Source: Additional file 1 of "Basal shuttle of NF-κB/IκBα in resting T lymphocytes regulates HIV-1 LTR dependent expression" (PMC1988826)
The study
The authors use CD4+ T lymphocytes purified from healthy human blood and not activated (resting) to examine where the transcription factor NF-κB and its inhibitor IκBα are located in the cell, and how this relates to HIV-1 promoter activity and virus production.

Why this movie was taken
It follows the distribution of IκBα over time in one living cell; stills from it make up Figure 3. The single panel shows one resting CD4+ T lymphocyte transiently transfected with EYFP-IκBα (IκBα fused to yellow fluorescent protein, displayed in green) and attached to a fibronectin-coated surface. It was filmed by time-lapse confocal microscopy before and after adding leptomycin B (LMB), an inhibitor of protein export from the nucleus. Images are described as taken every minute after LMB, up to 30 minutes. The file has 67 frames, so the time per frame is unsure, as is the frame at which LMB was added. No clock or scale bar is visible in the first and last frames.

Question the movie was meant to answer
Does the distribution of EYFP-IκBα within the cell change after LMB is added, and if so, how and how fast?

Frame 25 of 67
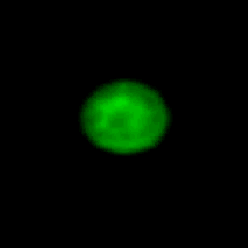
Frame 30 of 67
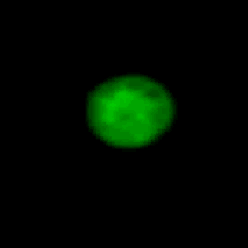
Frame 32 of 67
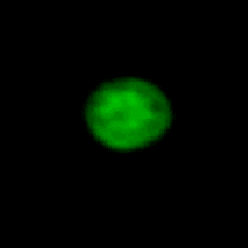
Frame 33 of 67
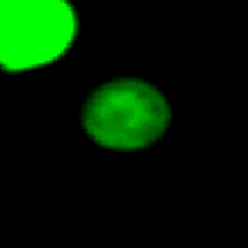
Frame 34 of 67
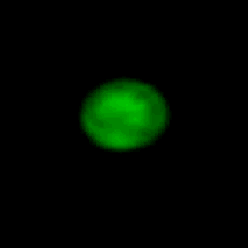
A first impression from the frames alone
The arch of IκBα opens toward the residual cytoplasmic patch, so it may be an indented nucleus rather than a nucleus with a nucleolus. Seen: early on (about frames 4–24) EYFP-IκBα surrounds a central dim patch nearly all round. Later the strong signal is an arch (clear in 36, 43–53, 59–67). Its open side usually faces the brighter cytoplasmic patch (43, 53, 61), even after the cell turns. In frame 1 the dark nucleus also had a flattened edge toward the thick pocket. Established: lymphocyte nuclei can be indented, and the centrosome and Golgi often sit in the indentation. Inference: the arch may be the true nuclear outline and the later dim patch a cytoplasmic hollow poor in IκBα, seen as the cell tilts or as the nucleus reshapes. The notes mostly read the patch as a nucleolus. If this is right, nucleus-to-cytoplasm ratios using the whole centre are underestimated late in the movie, and the 'near-plateau' may hide further accumulation. An off-centre slice remains a simpler alternative.

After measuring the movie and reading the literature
Blocked-export T cell: bright nuclear ring becomes arch
In the one T cell filmed, the bright inhibitor signal changed from a ring to an arch lying opposite the thicker cytoplasm in 31 of 32 late frames, but without a nuclear marker the gap could be a dent in the nucleus or a region inside it that the protein avoids.

The test that would settle this, a DNA or lamin marker with a z-stack, cannot be run: there is one cell, one slice, one colour and no control movie. What follows describes that cell only.

Much of what the first reader saw is there. After export is blocked, IκBα in the nucleus first surrounds a dim spot and later forms an arch. In three-frame averages the ring's weakest side is nearly lost in 27 of 27 measurable late frames, against 6 of 21 early ones. The arch lies opposite the brighter cytoplasmic patch in 31 of 32 late frames but only 10 of 21 early ones, and the two swing together as the cell turns. Two points are weaker than described. The opening faces the patch only roughly, within 45 degrees in 15 of 27 frames, with a steady offset of 37 degrees. And a faint far wall remains in 22 of 22 averaged frames of 36-57.

Opposition alone means little: the nucleus was already off-centre and flattened toward the patch at the start. The dim spot tells more. It holds its direction to the patch from early on (R 0.92 to 0.97), so it looks like one landmark. It begins inside the old nuclear outline in 21 of 21 frames and ends at its edge, inside in 14 to 26 of 26 depending on threshold. Before the drug, that edge position was a little brighter than nucleus but far from cytoplasm-bright.

The paper's Figure 2a shows LMB-treated cells with voids in the bright nuclear mass and a dark band around it, so bright IκBα need not mark the nuclear border. I therefore lean, at about 50%, to an excluded region near the flattened edge. A true indentation stays at about a third: simple models of the two fit almost equally (rms 0.073 and 0.075; no hollow 0.085), the hollow is as dim as nearby cytoplasm, and early frames do not favour any hollow model. Focal drift may contribute, as cell area falls by a quarter.

One warning holds either way. The whole-centre ratio to the rim barely rises after frame 19 (1.51 to 1.60) while the brightest third goes from 1.63 to 1.88. Its cause is untested.

The source passages describe fast filling only; Figure 3 shows no late arch, and Figure 4 is blots and a gel. The nearest known result is the paper's own Figure 2a; only the time course and shared turning are new, in one cell.

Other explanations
1. Indented nucleus with an IκBα-poor cytoplasmic hollow (first reader), about 33%. For: arch roughly open toward the patch; late dip at the old nuclear edge; hollow as dim as local cytoplasm, and notch fit nearly equal (rms 0.075 and 0.069 against 0.073 and 0.067); notched cells in Fig. 2a. Against: no cytoplasm-bright notch there in frames 1-2 and solidity only 0.88-0.90, though organelles or another slice could hide one; the early dip is inside the old outline in 21 of 21 frames; a weak far wall persists in 22 of 22 averaged frames of 36-57, although the cytoplasmic patch could supply it.

2. Off-centre slice or nucleus without a hollow, about 5%. For: off-centre position alone explains the opposition to the patch (inference). Against: worst late fit (0.085, 0.093); a dip is measurable in 27 of 31 averaged late frames.

3. Focal drift, tilt or shrinkage as the main cause of the change, about 10%, and a likely contributor to any reading. For: area falls about 25%, frames 2-4 change abruptly. Against: stable turning with the patch in 31 of 32 late frames.

4. Early ring closed by bright cytoplasm that later fades: a contributor. For: patch-side brightness in 5-12 runs beyond the old nuclear edge. Against: a separate ridge at x = 0.45 in 13-24.

5. Noise or compression, under 2%.

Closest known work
PMC1988826 (source; opened by keyword, Figs 1-4 viewed) is the nearest: same cell type, drug and fusion protein, and Fig. 2a already shows notched and hollow nuclear patterns. What is left as new is only the time course in one cell: ring to arch, dip and arch turning with the cytoplasmic patch.
PMC10203502 (opened by keyword): IκBα-eGFP accumulates in the nucleus after LMB in clonal cell lines; passages read give nuclear intensity, not shape or hollow.
PMC3532443 (opened by keyword): T-cell nuclei (H2B-EGFP) elongate on activation; nuclear deformation, but no LMB or IκBα.
PMC4802043 (opened by keyword): centrosome tethered to the nucleus in resting lymphocytes; makes a centrosome-side hollow plausible only.
PMC11164909 (opened by keyword): chromatin loosening on T-cell activation by STORM; no IκBα in passages read.
PMC6210184 (opened by keyword): NF-κB and nucleoli review; did not settle IκBα exclusion.
PMC7866036 (opened by keyword): no lymphocyte match.
Ten searches listed no paper on a patch-facing IκBα arch after LMB.

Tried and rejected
A check crashed and was replaced by; the last part of a check crashed and was rerun as a check. Single-frame opening angle was noisy (p about 0.03-0.04 against shifted nulls). Unrotated check of late hollows against the frame-2 nucleus (24 of 24) was discounted because the cell turns; the patch-aligned check replaced it and was threshold-dependent. My earlier statements that the dip 'breaks the nuclear edge' and that its late position 'reads like nucleus' were too strong and are withdrawn: it reaches the edge zone, where brightness was slightly raised. Model fits did not separate an excluded body from a notch. Crops in checks cut the cell and were not used.

